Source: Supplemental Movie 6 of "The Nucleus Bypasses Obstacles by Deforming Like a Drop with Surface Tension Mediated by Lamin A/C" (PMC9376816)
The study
The authors culture cells on arrays of thin, fibronectin-coated vertical microposts (about 1 µm wide, spaced more closely than a nucleus is wide), as a stand-in for slender tissue fibres. They film nuclei meeting these obstacles and test the role of the nuclear lamina protein lamin A/C.

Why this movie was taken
It is one of a set comparing nuclei with different lamin A/C status. The cell is a mouse embryonic fibroblast lacking the Lmna gene (Lmna-/-), made to express wild-type GFP-lamin A (green, nuclear lamina). Microposts are labelled with rhodamine-fibronectin (red). Left panel: green and red. Right panel: the same field with a cyan channel and a transmitted-light image added; the legend does not name the cyan label, probably a live DNA dye. Confocal time-lapse, clock 0 to 390 min, 27 frames, so about 15 min apart. Scale bar 10 µm according to the legend, though the stated post spacing suggests nearer 5 µm.

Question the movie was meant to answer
What happens to the shape and position of this nucleus over time among the microposts?

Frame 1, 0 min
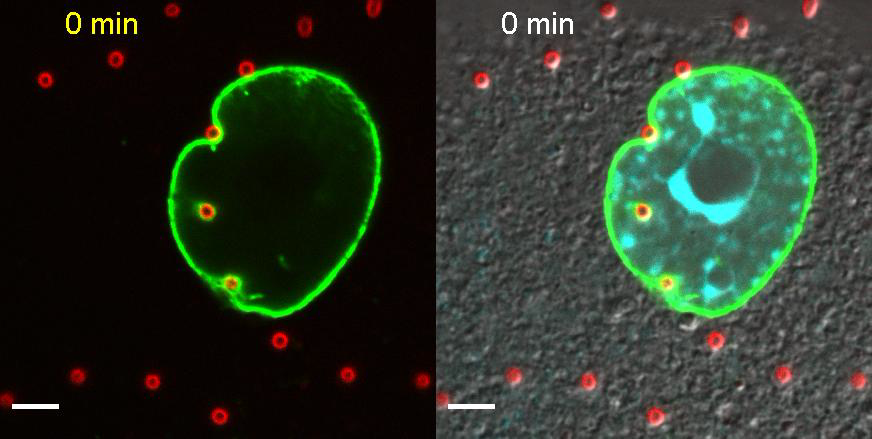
The nucleus of this fibroblast is a chromatin-filled body wrapped by a lamina, a protein meshwork under the inner nuclear membrane. A-type lamins make that meshwork stiff and help it hold a smooth surface under tension. Actomyosin and microtubule motors push and pull the nucleus through LINC complexes, so in a post array these forces press it against slender obstacles. This cell lacks its own Lmna but carries wild-type GFP-lamin A, so the movie asks whether the restored lamina lets the nucleus resist, deform around or slip off the posts.

The rescue protein has assembled properly, forming a thin, continuous rim with little signal inside. The nucleus is already indented: one post sits in a sharp notch with the lamina curved tightly around it, while another only touches the edge. Two more lie within the outline, near the same side, and lamina encircles at least the inner one. The envelope is therefore probably invaginated around these posts rather than pierced, though one optical plane cannot distinguish a pocket from a full tunnel. Short lamin folds beside the lower post suggest local slack or wrinkling. The presumed DNA dye marks chromocentres, typical of mouse, and heterochromatin capping a large nucleolus; chromatin stays inside the rim, with no visible rupture.

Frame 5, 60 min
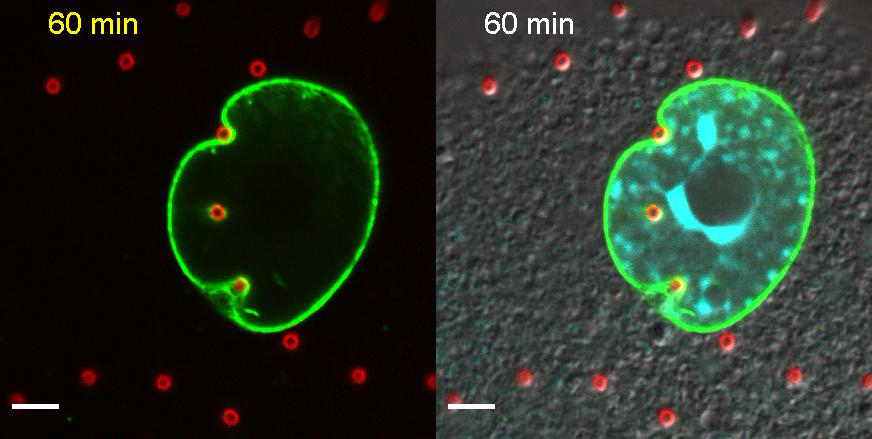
The nucleus is creeping through the array, and its envelope yields locally to the posts rather than stopping or tearing. Against the posts, which themselves shift together because of stage drift, the lamina, nucleoli and chromocentres move gradually as one body, about 2 µm in the hour, toward the indented flank and the end with the lamina folds. The trailing edge has pulled free of the post it touched, while the opposite end has closed on the next post.

The notch keeps its depth of roughly 2 µm, with lamina curving tightly around its post, as the rim slides along it. At the lower post, the neighbouring rim has drawn inward and crumpled into folds, turning a shallow contact into a cleft. The inner post remains ringed by lamina and now lies farther from the rim.

Cytoskeletal pulling or pushing probably drives this, with the posts as fixed resistance. Overall size and smooth outer curvature are nearly unchanged, and chromatin stays enclosed, so the deformation is confined to post contacts, consistent with a taut, functional rescued lamina.

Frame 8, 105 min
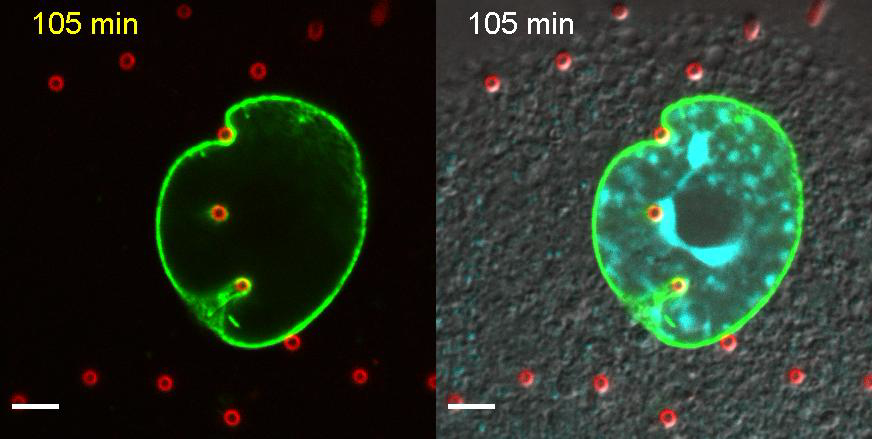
The nucleus keeps sliding through the array in the same direction, fastest around 75 to 90 min, and it engulfs and bends around posts rather than being halted by them. The rim, nucleolus and chromocentres travel together while the posts barely move, and the leading end now touches the next post without yet forming a clear notch.

The cleft at the lower post has become a narrow lamina-lined fold running from the post back to the crumpled rim. As the nucleus advances beyond this post, the envelope's flanks probably come together behind it. The upper notch persists, but the lobe beyond it is shrinking as the nucleus slides past.

The inner post now abuts the heterochromatin around the nucleolus, whose nearby arm is steeper, perhaps pushed aside by the lamina-lined pocket. Fine roughness along the trailing flank suggests local lamina slack. Chromatin remains enclosed and the lamin rim shows no obvious gap, so the envelope appears to be accommodating the posts without rupture.

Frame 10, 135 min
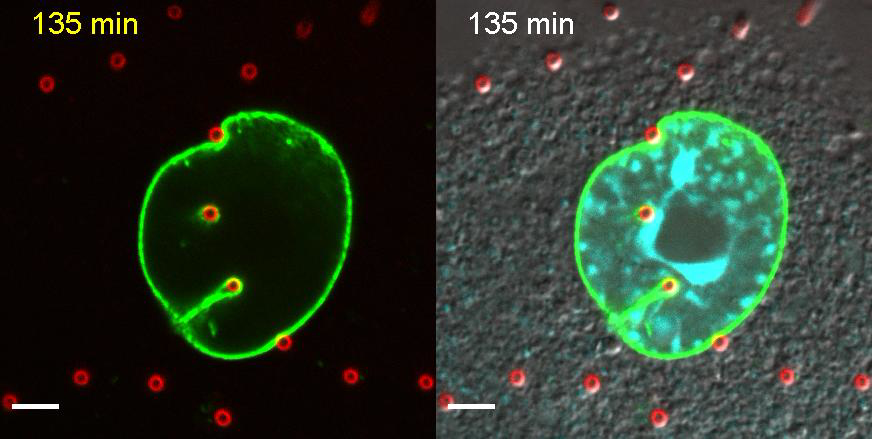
The nucleus makes another advance past the posts, a little faster in the second half of this interval. It deepens one envelope infolding while partly releasing another. The rim, nucleolus and chromocentres shift together toward the lower leading end, and the post array holds its spacing, so this is nuclear movement rather than post bending.

At the lower post, the lamina fold has lengthened and straightened into a narrow seam reaching the advancing rim, where the crumpled patch has condensed to a point. The post probably anchors the fold's inner end while nuclear lobes advance and press together on the far side. By contrast, the upper notch is shallower, down from about 2 to 1.4 µm, because the lobe behind it is sliding down past the post. The leading end now bears on the next post, beginning to bend around it.

The nucleolus-associated heterochromatin has slid along the inner post and moved closer to the lower one, and the nucleolus looks more angular, suggesting that the pockets transmit local load inward. Wrinkles persist at the trailing end, but chromatin remains enclosed, with no visible rupture.

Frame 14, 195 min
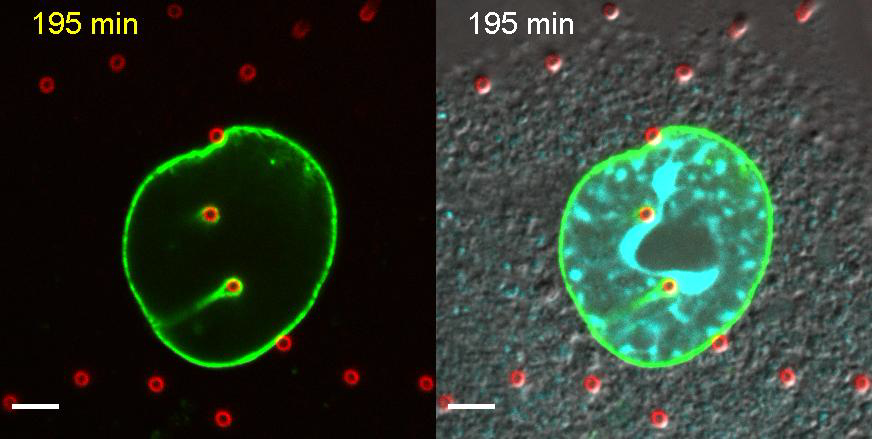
The nucleus almost pauses until about 165 min, then advances again at roughly 3.5 µm per hour, shifting first diagonally toward its leading end and then sideways, while the internal posts load its core. The heterochromatin-wrapped nucleolus is driven between the inner and lower posts: its cap bulges through the gap, its arm bends around the inner post and its lower edge flattens above the other. This strengthens the idea that lamina-lined pockets transmit force inward, as the dense core meets fixed obstacles.

The lower fold is resolving from its outer end. Its lamin seam thins, then fades near the rim, and the crumpled patch smooths into a continuous contour, although lamin still rings the post. The fold's envelope sheets are probably withdrawing above or below this plane, leaving a pocket around the post; membrane fusion cannot be excluded, but a single section cannot show it. The upper notch has nearly flattened as its lobe slides past. Chromatin remains enclosed within an apparently intact rim, so the lamina recovers its smooth curvature once local constraint eases.

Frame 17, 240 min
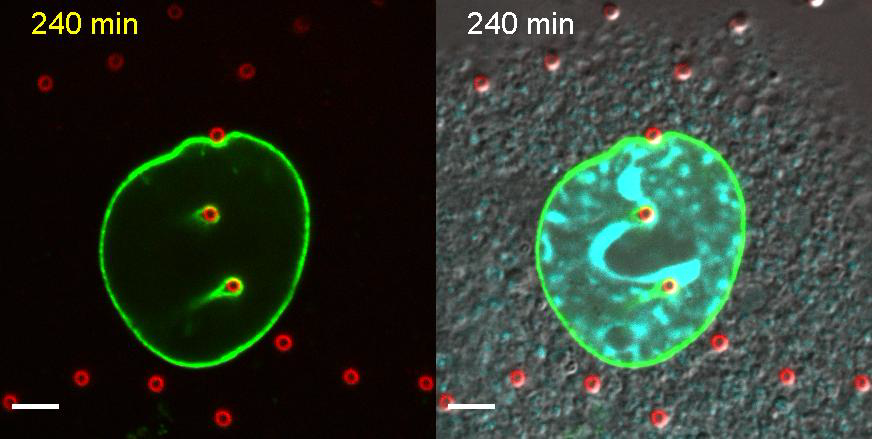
The nucleus now moves steadily sideways, toward the flank where the lower fold used to open, while its core squeezes between the two internal posts. Rim and chromocentres travel together past stationary posts, and the trailing flank comes away from the post it touched at the lower end by about 210 min.

Along the upper rim, the envelope slides beneath its post, so the remaining shallow dent moves along the rim and a new shallow lobe forms on its leading side. The lower seam keeps shortening into a tapered tail, and the inner post gains a small tail in the same direction. Both look like wakes of envelope closing behind posts as the nucleus passes.

The nucleolus becomes longer and flatter, its length-to-width ratio rising from about 1.5 to 2.4, probably because its heterochromatin cap advances through the gap while the lower lobe lags at its post. Heterochromatin also bends more tightly around the inner post. The rough trailing lamina smooths, and no rupture is visible, supporting local, reversible deformation.

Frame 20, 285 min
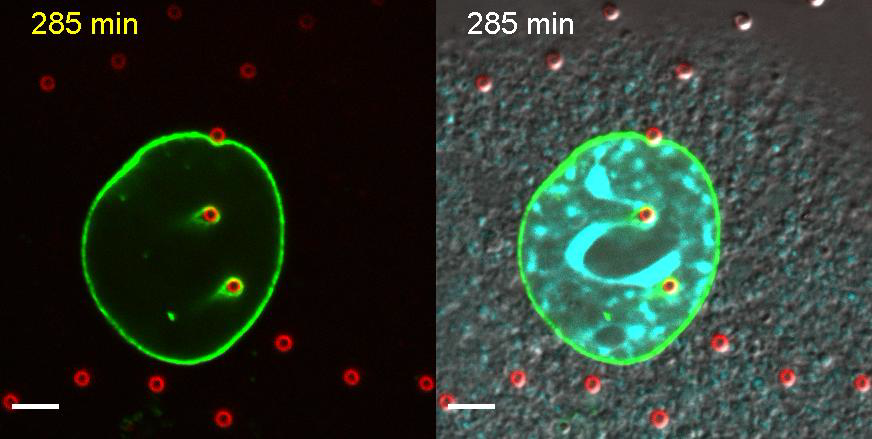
The nucleus keeps sliding sideways between the posts at up to 4 µm per hour, fastest early, and slows after about 270 min. Its trailing flank closes in on the two internal posts while the leading flank bulges away, so the posts now sit off-centre. Along the upper rim, the envelope slips past its post: the new leading lobe has filled into a smooth, rounded shoulder, leaving only a small dent.

The lower post's lamin tail shortens further. A short lamin strand beside it sharpens and compacts into a bright speck that travels with the nucleus. This is probably the separate short lamin fold that lay beside the lower post from the start and had dimmed as it left the optical plane, rather than a new remnant of the seam; a lamin aggregate is also possible.

The core still feels the posts. The heterochromatin arm hooked around the inner post is drawn into a thin strand as chromatin on both sides moves on, and the lower arm slides past its post. Chromatin remains enclosed by a continuous rim, so the rescued lamina regains its smooth outline without visible rupture.

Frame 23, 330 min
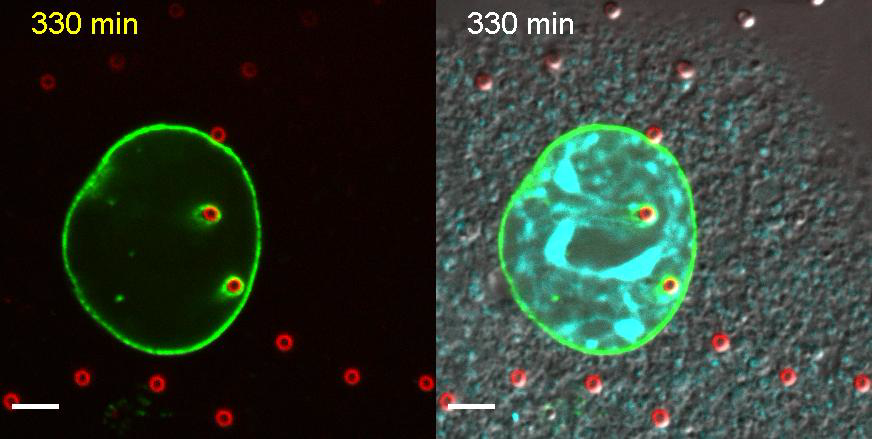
The nucleus continues sideways at a fairly steady pace, with a slight upward shift late in the interval, leaving its internal posts behind. The rim, nucleoli and chromocentres move together past stationary posts. Only a narrow strip of nucleus now separates the lower post from the trailing rim, which stays smooth and unnotched. The upper dent has almost vanished as the envelope slips past that post.

The lower post's lamin tail has shrunk to a compact halo, and the lamin speck fades, suggesting that it is dispersing or leaving this plane. Around the core, heterochromatin is releasing its hold: the nucleolar arm that hooked the inner post has shortened, leaving faint strands, and the lower arm has drawn clear of its post. Chromatin therefore probably stretches, then recoils or rearranges.

A shallow concavity with hazy lamin has formed on the leading flank, away from any visible post. It may be an obliquely cut fold caused by cytoskeletal forces or uneven advance. The rim remains continuous and chromatin enclosed.

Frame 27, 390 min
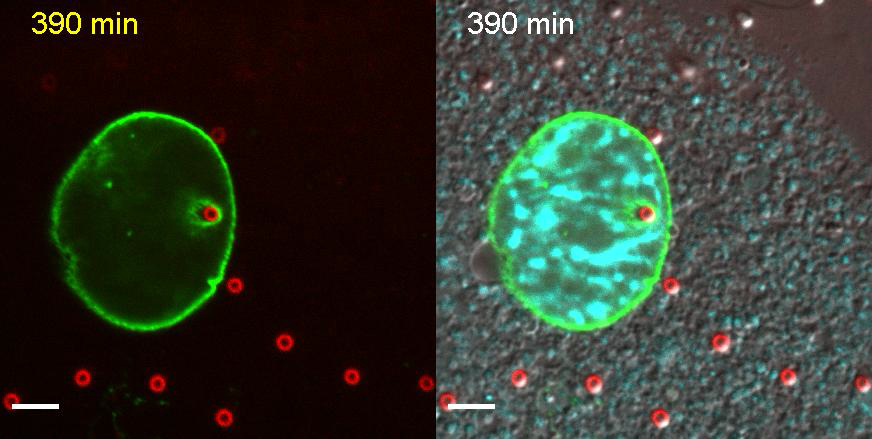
The nucleus slips off the lower post. It slows until about 360 min, then speeds up to nearly 5 µm per hour, now moving diagonally, sideways and upward in about equal measure. The strip of nucleus behind that post thins until its lamin halo meets the trailing rim at about 345 min. By 375 min the post sits in the rim, and at 390 min it lies outside, leaving a small lamin-rich kink. This favours a pocket open at one end, with the last strip lifting over or sliding past the post; a brief membrane break cannot be excluded, but no chromatin spills.

The nuclear section also shrinks by about an eighth, the nucleolus section by more than half, and hazy lamin rises inside the outline while the leading rim wrinkles. The nucleus is therefore probably rounding up or rising so that the plane cuts nearer its cap; rounded nuclei elsewhere show such lamina wrinkles (PMC12910434). Volume loss cannot be ruled out from one section.

The inner post remains ringed, with a ragged wake toward the leading side, and its distance to the trailing rim has roughly halved. Heterochromatin becomes streaked along the direction of travel, probably from drag plus the changed plane. A round cytoplasmic body lies against the leading rim, so some dents there may not come from posts. Overall, this nucleus passes posts by local, largely reversible infolding.

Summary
The nucleus is a chromatin-filled body enclosed by a lamina that smooths its surface and spreads load. Cytoskeletal forces, not labelled here, probably carry it past fixed posts while its envelope folds locally around them. At 0 min a notch holds the upper post, and lamin rings the inner and lower posts. By 105 min the leading end has advanced past the lower post, leaving a crumpled, lamin-lined fold to the rim; by 135 to 165 min this is a long seam, and by 195 min it fades outward as the rim smooths.

After a near-pause at 135 to 165 min the nucleus moves mainly sideways, at about 2 to 4 µm per hour. By 285 min the upper notch is a small dent, the seam is a short tail, and the nucleolus is elongated between the two internal posts. Between 375 and 390 min the lower post leaves through the trailing rim; the inner post stays ringed. The nuclear section, steady near 460 µm² until about 180 min, shrinks to about 355 µm² by the end. Chromatin remains enclosed at the sampled times. Basal pockets sliding over the posts would explain the passage best, but the single section does not prove it.

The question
The nucleus stays rounded (length-to-width ratio 1.2 to 1.3) and deforms mainly where it meets posts, while moving about two-thirds of its own width through the array. That is roughly 15 µm if the bar is 5 µm, which the 8 µm post spacing in the companion movies supports. Frames at 0, 105 and 195 min show the notch and the growing, then fading, seam; 285 and 390 min show the outline smoothing and the lower post passing from inside to outside.

The movie answers the question clearly for position and in-plane shape, because the posts give a fixed reference. It answers only partly in three dimensions. Alone it cannot show that lamin A causes this behaviour. In the companion movies, unrescued Lmna-/- nuclei are elongated and irregular among posts while wild-type nuclei stay compact, and this nucleus resembles the wild type; but it is one cell. A drop-like lamina under tension, with excess area to spend on folds, predicts such local invagination (PMC10308086). Brief ruptures between frames are not excluded.

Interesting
1. The seam fades without leaving a lasting rim defect. Its sheets could retract vertically or, less likely, fuse and pinch off. The bright speck near its end at 270 to 330 min is probably a separate short lamin fold present from the start, so it is weak evidence for pinching. Confidence in the fading is high, in the route low. Test with fast z-stacks, an inner-membrane marker and a nuclear-import reporter.

2. The nucleolus goes from nearly round (about 105 min) to angular and then strongly elongated (ratio about 2.5 by 255 to 285 min) as its heterochromatin bends around the posts, suggesting that pockets load the core. Confidence is moderate. The late loss of nucleolar and nuclear section, with wrinkling and interior lamin haze, more likely reflects rounding or a plane nearer the cap than rupture, but volume loss is possible. Test with three-dimensional nuclear, nucleolar and histone markers, with and without chromatin decompaction.

3. The smooth zone beyond the granular cytoplasm expands, mostly by 255 min, on the side the nucleus leaves, so the cell rear may be retracting and the nucleus following whole-cell migration. Posts on that side and beyond the upper rim also lose most of their fibronectin signal while posts at the lower end keep theirs, so uniform bleaching is unlikely; stripping by the cell or focal tilt remain. Confidence is moderate for retraction, low for stripping. Test with a membrane label, cell-free post controls and myosin or LINC inhibition.

